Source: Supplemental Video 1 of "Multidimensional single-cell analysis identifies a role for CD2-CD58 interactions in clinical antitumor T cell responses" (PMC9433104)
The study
The authors use time-lapse imaging microscopy in nanowell grids (TIMING) to follow single CD19-specific CAR T cells with tumor cells, measuring migration, contact, target death and IFN-γ secretion by the same cell.

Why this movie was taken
It is an example well from the profiling of patient infusion products (axi-cel, 19-28z CAR T cells). One nanowell holds a CAR T cell (effector, blue), a human NALM-6 pre-B leukemia cell (target, shown red/pink) and beads coated with IFN-γ capture antibody, over a transmitted-light image. Green is used for annexin V, which reports apoptosis, and for beads. Blue is also used for IFN-γ signal on beads, which is revealed with labelled antibodies only after the time-lapse, so the closing image may come from this separate end-point scan. Text labels are overlaid beside the well. The assay was imaged every 5 min for 6 h; the printed clock (hh:mm) starts at 00:00 and playback is 900×. The clock is absent from the last frame. Scale bar 20 µm.

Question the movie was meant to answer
How does this T cell move and interact with the target, what becomes of the target, and is IFN-γ captured on the bead?

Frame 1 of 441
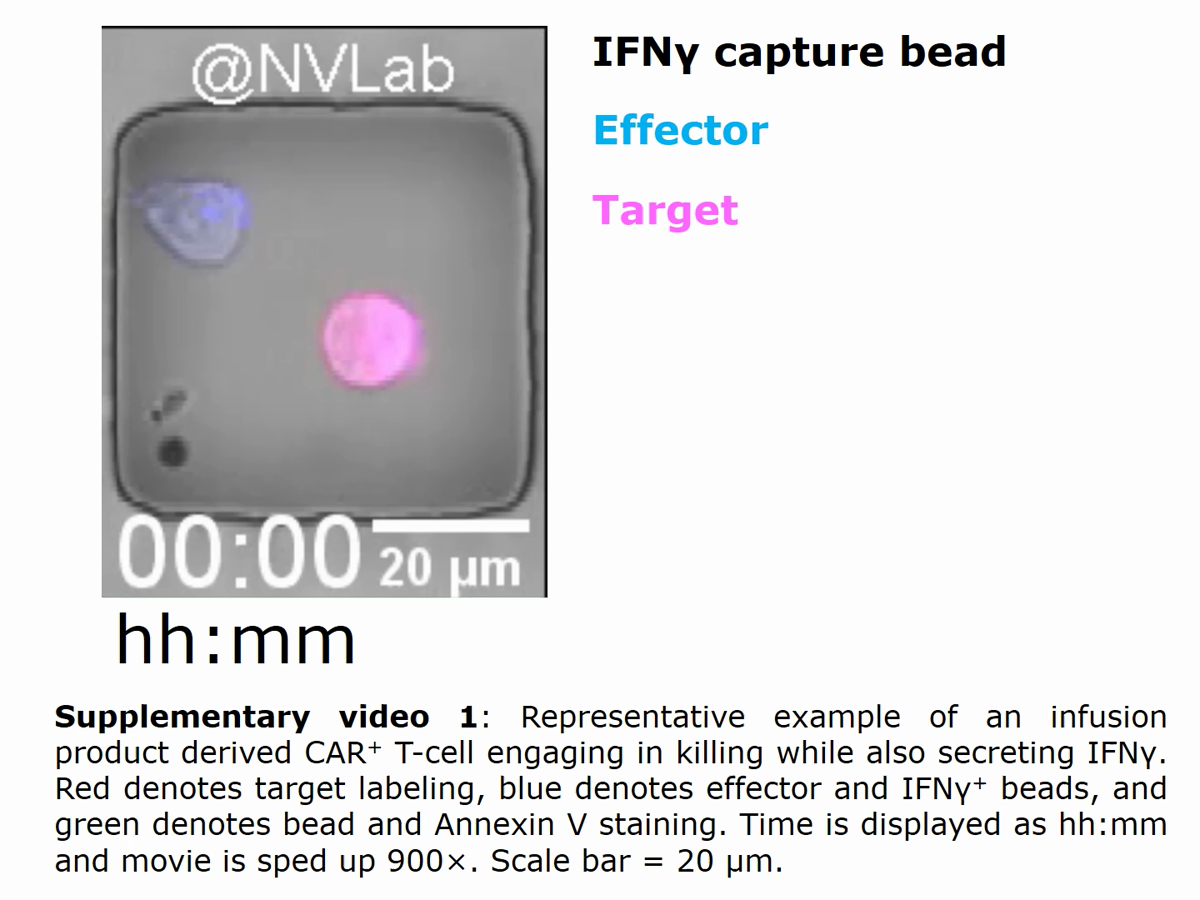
A CAR T cell from a patient's axi-cel infusion product shares a nanowell with one CD19-bearing NALM-6 leukemia cell, so any encounter and its outcome can be assigned to this pair. The 19-28z receptor joins a CD19-binding antibody fragment to CD28 and CD3ζ signalling domains. In other work, binding CD19 builds a synapse where the T cell polarizes its granules and releases perforin and granzymes, driving target apoptosis; the same signalling induces IFN-γ, most of which takes longer because it needs new synthesis, although killer T cells can also release a small granule-stored pool early [PMC13035909]. Annexin V will report phosphatidylserine exposed on a dying cell, while the capture bead accumulates IFN-γ that is read only at the end.

At 00:00 the two cells have not met: roughly 15 µm separates their edges, so CAR signalling from this target has probably not begun in the well. The T cell is already polarized, with a broad body and a tapered end toward the wall, the asymmetric outline of a crawling lymphocyte, though one frame cannot give its direction. The leukemia cell is round apart from one small surface bump, about 12 µm across and strongly labelled, with no evident annexin V signal, so it appears intact. The small dark sphere in the corner away from both cells is probably the bead.

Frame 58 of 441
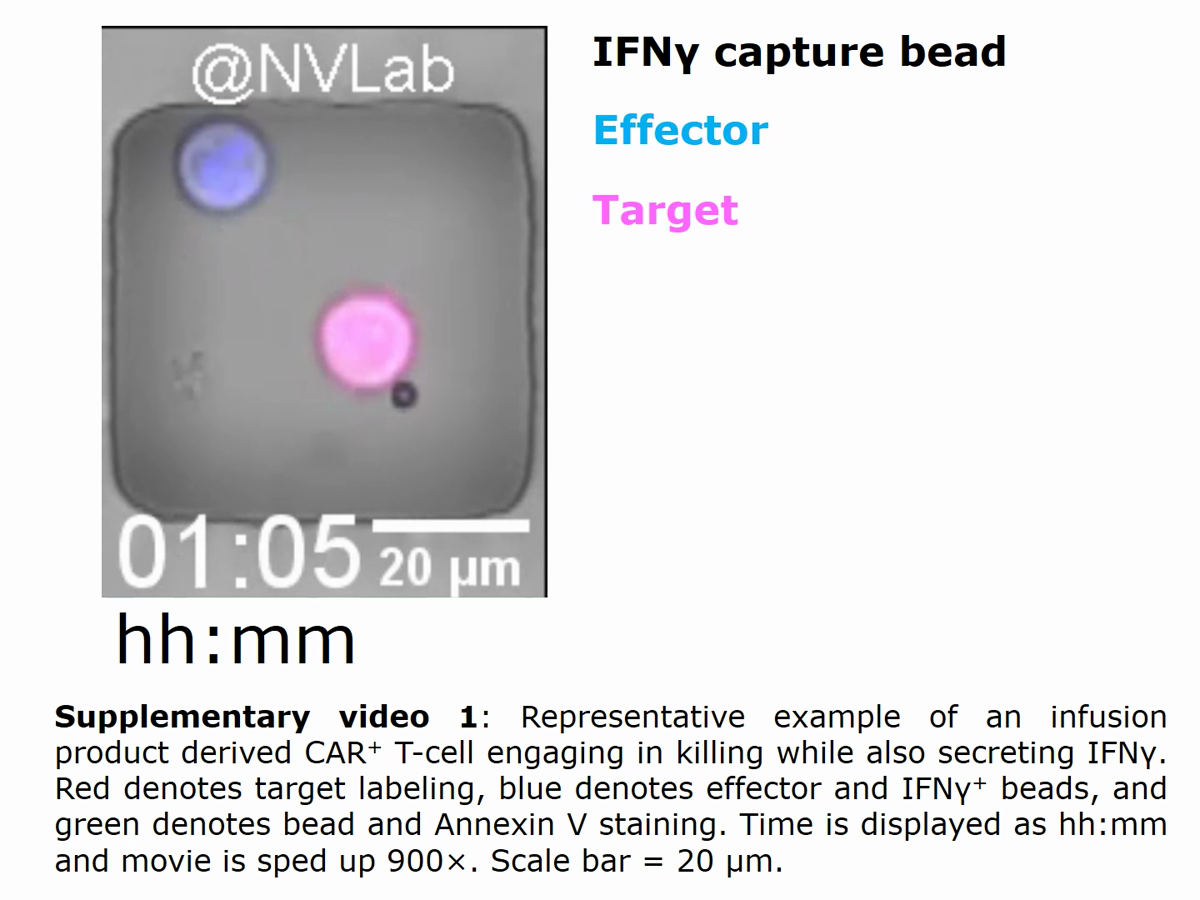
The CAR T cell is still searching and has not found its target: it wanders over an area about 15 µm across, from its corner to the middle of the nearest wall, and never touches the leukemia cell. It can be quick, shifting about 11 µm between 00:05 and 00:10, which is lymphocyte crawling speed. It came closest at about 00:10, with a gap of roughly 9 µm, then backed off, and at 01:05 about 17 µm separates the two edges. This looks more like undirected wandering than homing. The T cell is polarized at 00:00 and 00:20, carries a small knob at 00:25, and is round at 00:10 and from 00:30 onward, probably because its actomyosin front-rear polarity keeps collapsing, so some of the later small shifts may be passive drift.

The NALM-6 cell barely moves and stays round and brightly labelled without evident annexin V signal. Its small, transient edge bumps are probably ordinary membrane activity, since they do not progress. The dark sphere drifts freely and by 01:05 sits against the target, which fits a loose capture bead. Without contact, CAR-driven killing and IFN-γ induction by this target have probably not begun.

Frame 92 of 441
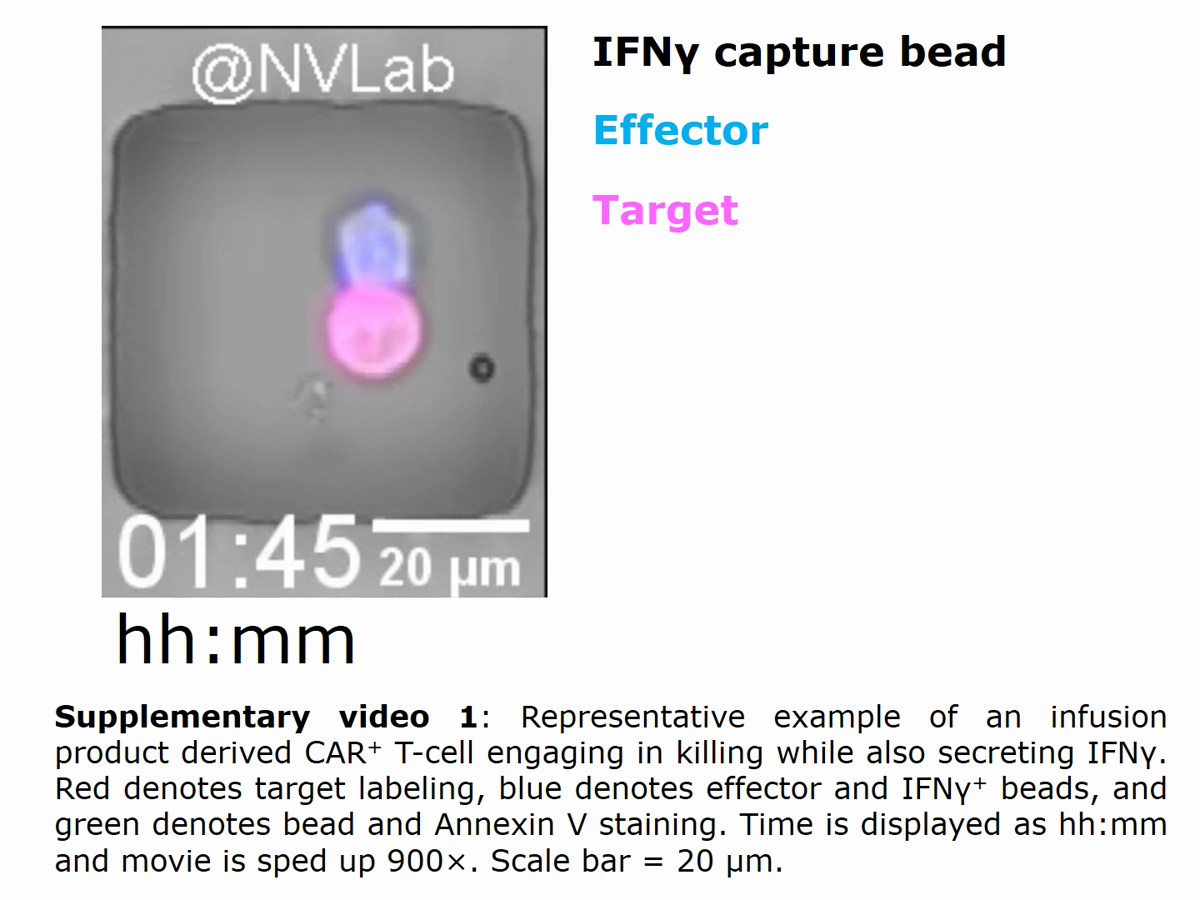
The CAR T cell has now found the leukemia cell and formed a conjugate, starting the period in which CD19 could engage the 19-28z receptor. Motility came first: the T cell was round until 01:10, then by 01:15 had a broad ruffled front and a thin trailing tail, probably a uropod, so its rounded state was reversible. That first move did not bring it to the target; it was back near its corner by 01:20, and compact at 01:35, still about 13 µm from the target's edge. It then covered about 17 µm in one 5 min interval, roughly 3.5 µm/min, and by 01:40 it already overlaps the target's flank. The T cell is strongly blurred at that moment while the target stays sharp, so it has probably risen out of the focal plane, and overlap alone cannot prove touch. This stop-and-go path still fits random search.

By 01:45 the T cell is back in focus and has moved about 75° around the target. It is elongated, with one end pressed broadly against the target, so it shifted position before settling. This suggests adhesion and perhaps an early synapse, though neither CAR clustering nor granules are labelled. The NALM-6 cell remains round and brightly labelled without evident annexin V signal, so no lethal response is visible yet. The bead has drifted away from the target.

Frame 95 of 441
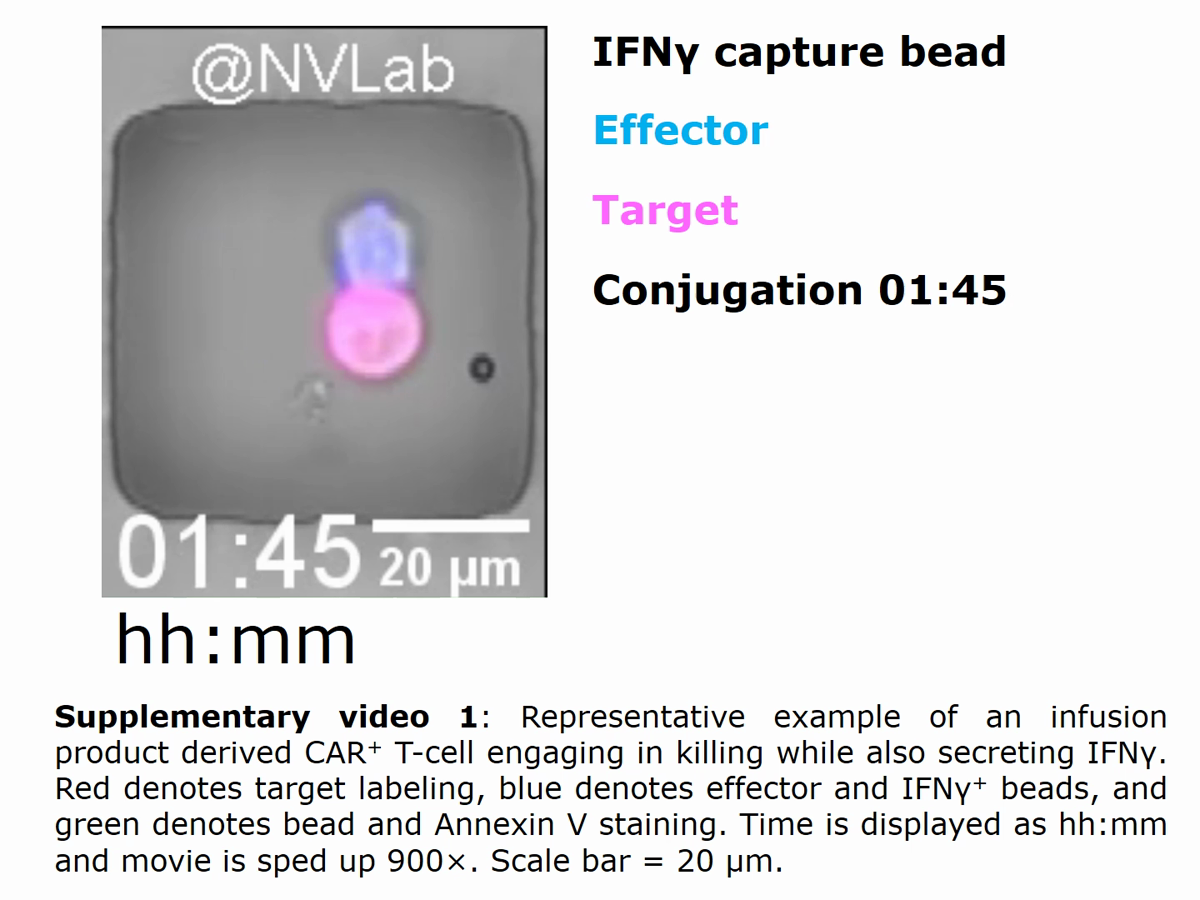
The CAR T cell and leukemia cell are in the same state as before, because the clock still reads 01:45 and this is the same moment held on screen; it is not evidence that the contact is lasting. The authors' added label scores conjugation at 01:45, which agrees with the broad T cell-target contact already described. The first touch was probably earlier: the out-of-focus T cell already overlapped the target at 01:40, so contact may have begun 5 min or slightly more before this score.

This sets the scored time zero for the pair: any later annexin V signal on the NALM-6 cell can be timed from here, with about 5 min of uncertainty, and IFN-γ induced by this target would have to follow first contact. The target is still round, brightly labelled and without evident annexin V signal, so contact precedes any visible sign of death. Whether the contact becomes a stable, signalling synapse or a brief touch needs later time points.

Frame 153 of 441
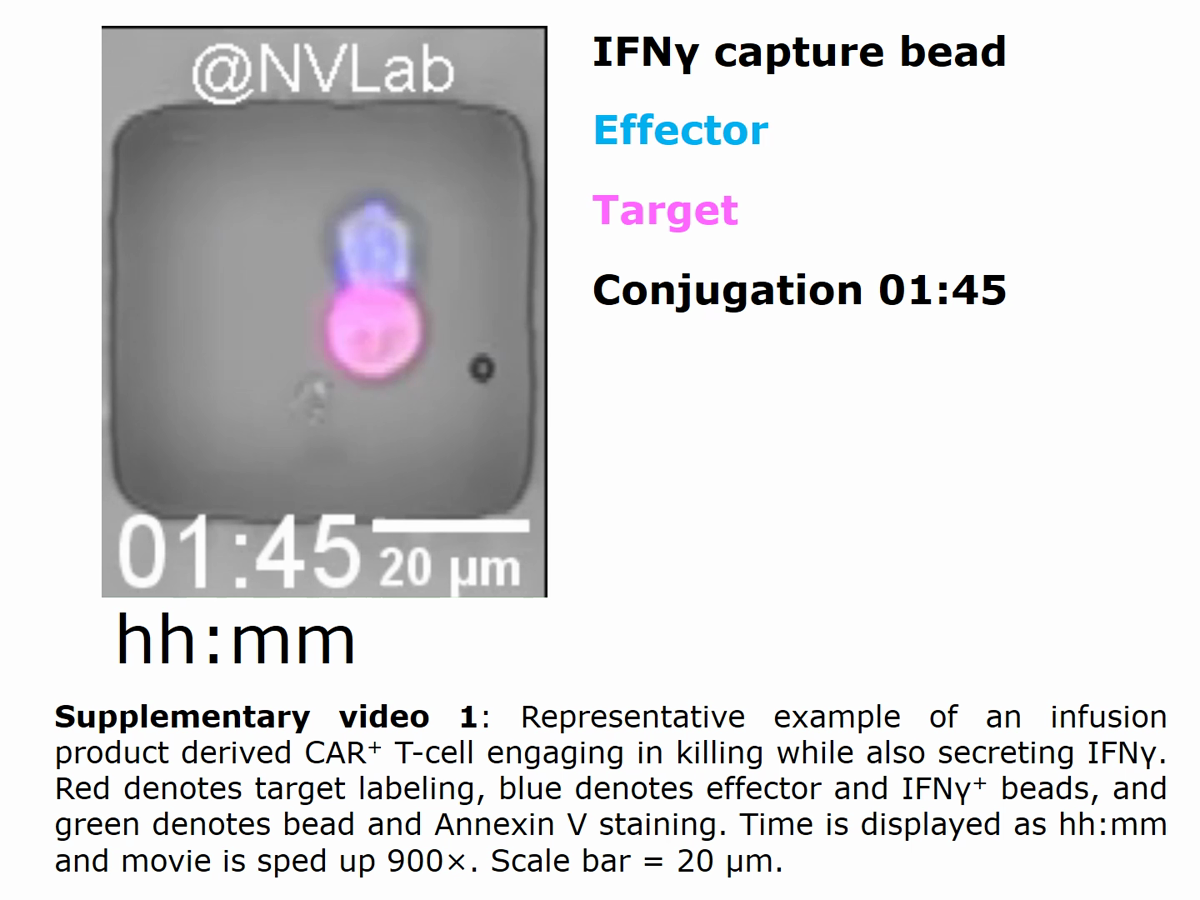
The CAR T cell-leukemia cell pair has not advanced in time: the clock still reads 01:45, so this is the same held moment and no biological change can be read from it. The unchanged T cell outline, target labelling and bead position therefore say nothing about how stable the conjugate is, or about how long the NALM-6 cell survives contact.

What the moment does establish is the starting state of the pair: a T cell elongated against a round, intact-looking target, with no evident annexin V signal on either cell and the bead lying free of both. The bead does not need to touch the T cell, since secreted IFN-γ can diffuse through the small well and be captured even though nanowells of this kind are open above and lose part of what is secreted [PMC5570329]. Whether CD19 engagement through this contact leads to killing remains to be seen once the clock resumes.

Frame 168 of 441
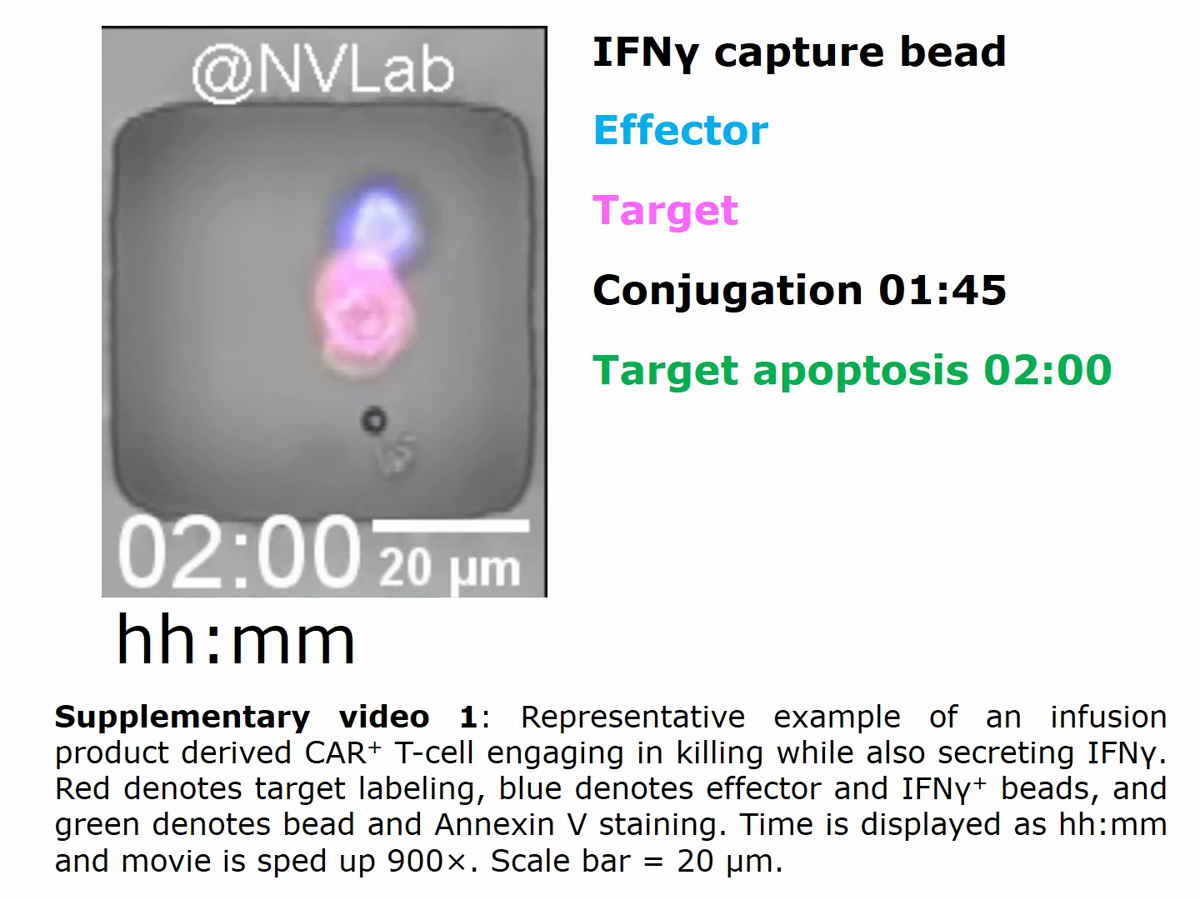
The leukemia cell is now dying in contact with the CAR T cell, and its shape changes before annexin V appears. At 01:50, within 5 minutes of scored conjugation, the NALM-6 cell loses its smooth round outline, with a lobe bulging beside the contact and a small point on its far side. Unlike its earlier transient bumps, this disruption leads to lasting change: by 01:55 the cell is drawn out toward the T cell, about 15 µm long and 11-12 µm wide, and by 02:00 a faint annexin V signal, strongest on the side away from the T cell, reports exposed phosphatidylserine, matching the authors' apoptosis label.

The delay from contact to annexin V is 15 minutes from the scored conjugation, or about 20 from the first overlap. That fits perforin and granzyme delivery better than death-receptor killing, which is usually slower, but granules are not labelled. CD19 CAR T cells with CD28ζ signalling killed within 20 minutes in other work [PMC11721525]. The early lobes may be blebs driven by cortical contraction, but the target's far edge hardly moves while its near side extends, so T cell pulling probably contributes. Retained target label argues against gross lysis.

The T cell broadens against the target, then narrows but stays attached throughout, so CAR signalling could continue toward IFN-γ production.

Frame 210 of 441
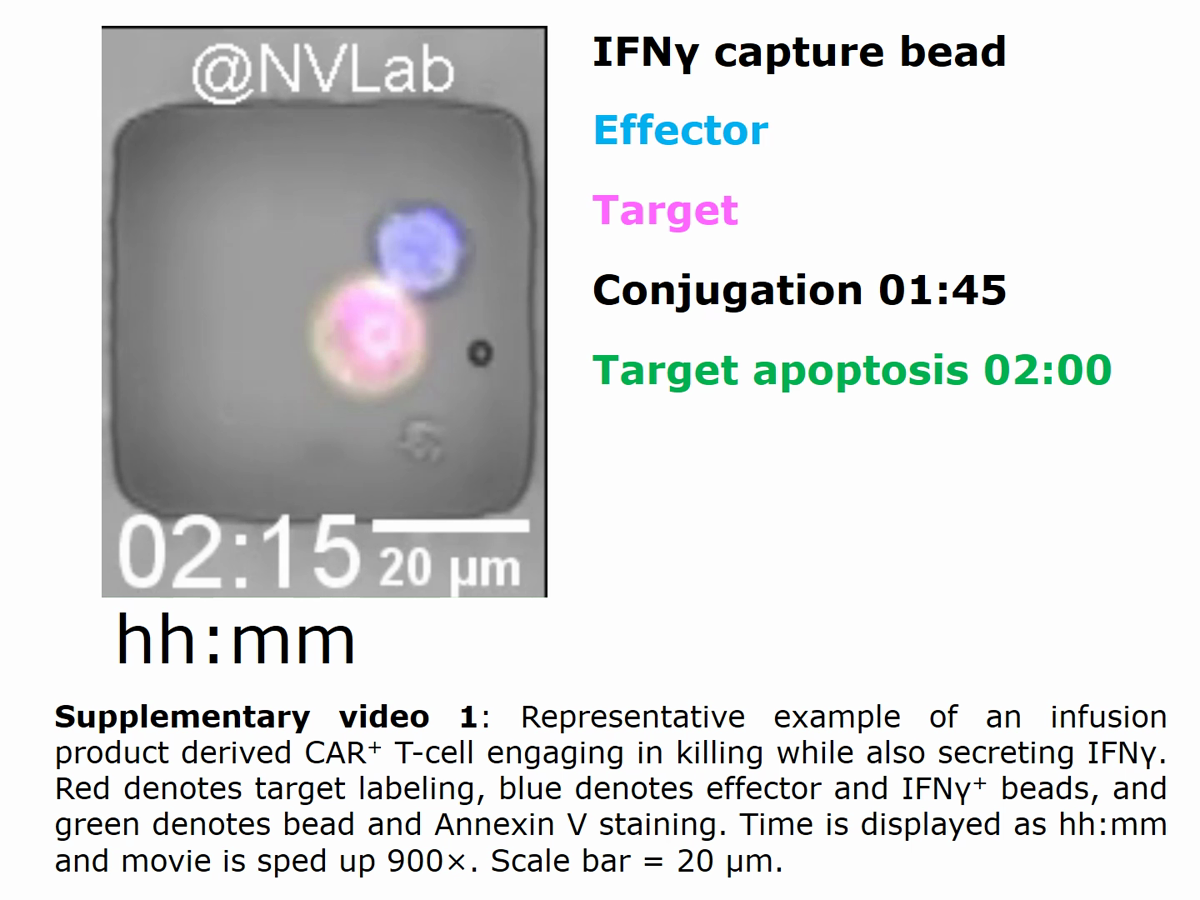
The leukemia cell moves deeper into apoptosis while the CAR T cell loosens its grip without letting go. Between 02:00 and 02:15 the annexin V rim strengthens, mostly on the side away from the T cell, so more phosphatidylserine is accessible there. The NALM-6 outline loses its lobes and becomes round again, but this is not recovery: the cell is now about 14-15 µm across, against 12 µm at the start, and its label has drawn in from the annexin V-rich edge. Probably the membrane is lifting off shrinking cytoplasm as a broad blister, with water entry another possibility. Retained label still argues against full lysis.

By 02:05 the T cell has rounded to about 11 µm and touches the target only at a narrow junction, still present at 02:15. In other work, killer cells detach once target caspases act, so this may be an early step toward release. CAR signalling may be waning, but IFN-γ production already started could continue.

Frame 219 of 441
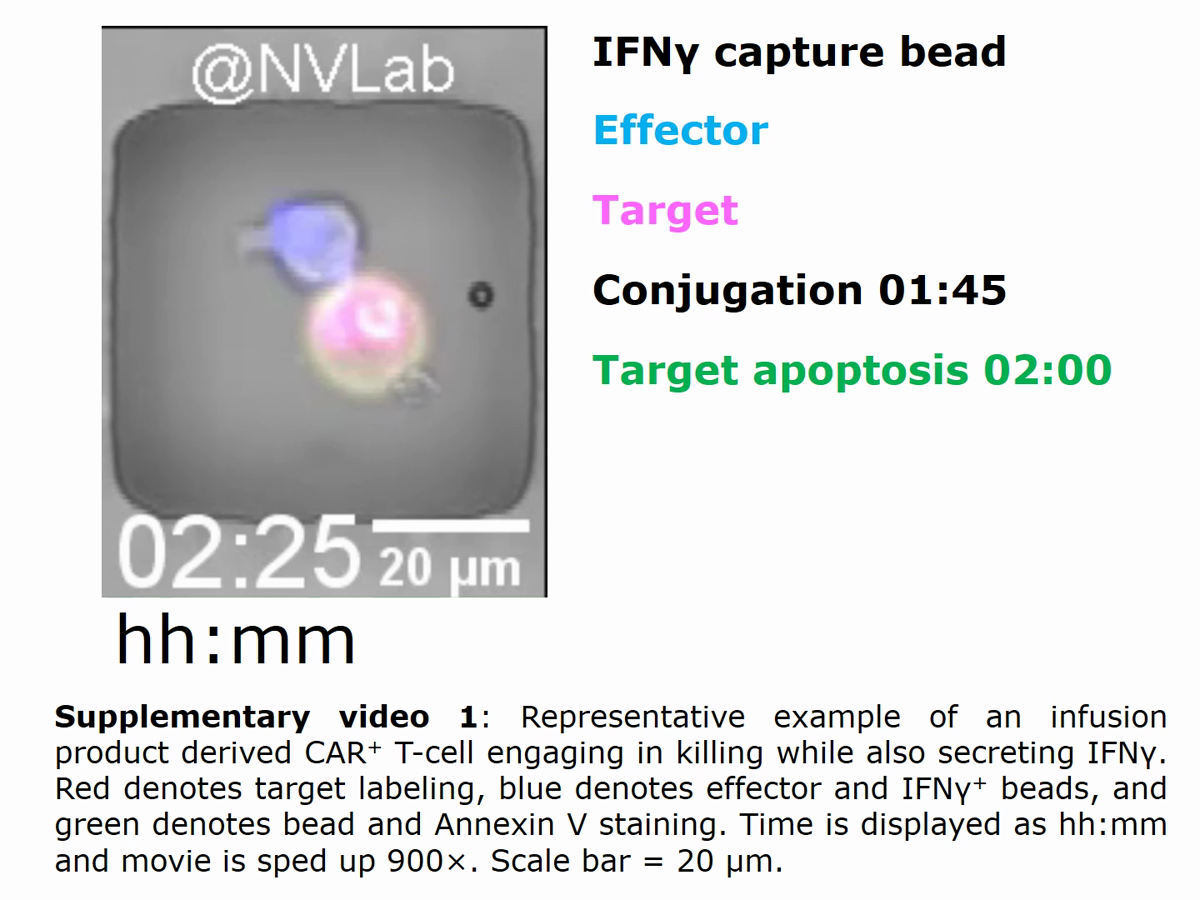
The CAR T cell is motile again but still tethered to its dying target. Round at 02:15, it has a new thin, weakly labelled process on the side away from the target by 02:20, and its attached side is drawn to a narrow neck, suggesting tension at the junction. By 02:25 it has swung about 60° around the target. It moves roughly toward the process, so this is probably a new leading edge pulling away, although a uropod is possible. Loosening the synapse may let front-rear polarity return before adhesion fails.

The leukemia cell's centre barely moves, but its annexin V-rich crescent and brightest label patch appear to turn with the T cell. The pair may therefore be pivoting as a unit, rather than the T cell crawling over the target. The target stays swollen at about 15 µm and its label remains gathered toward the contact side, so apoptosis persists without evident lysis. Continued contact leaves time for CAR signalling, but says nothing directly about IFN-γ.

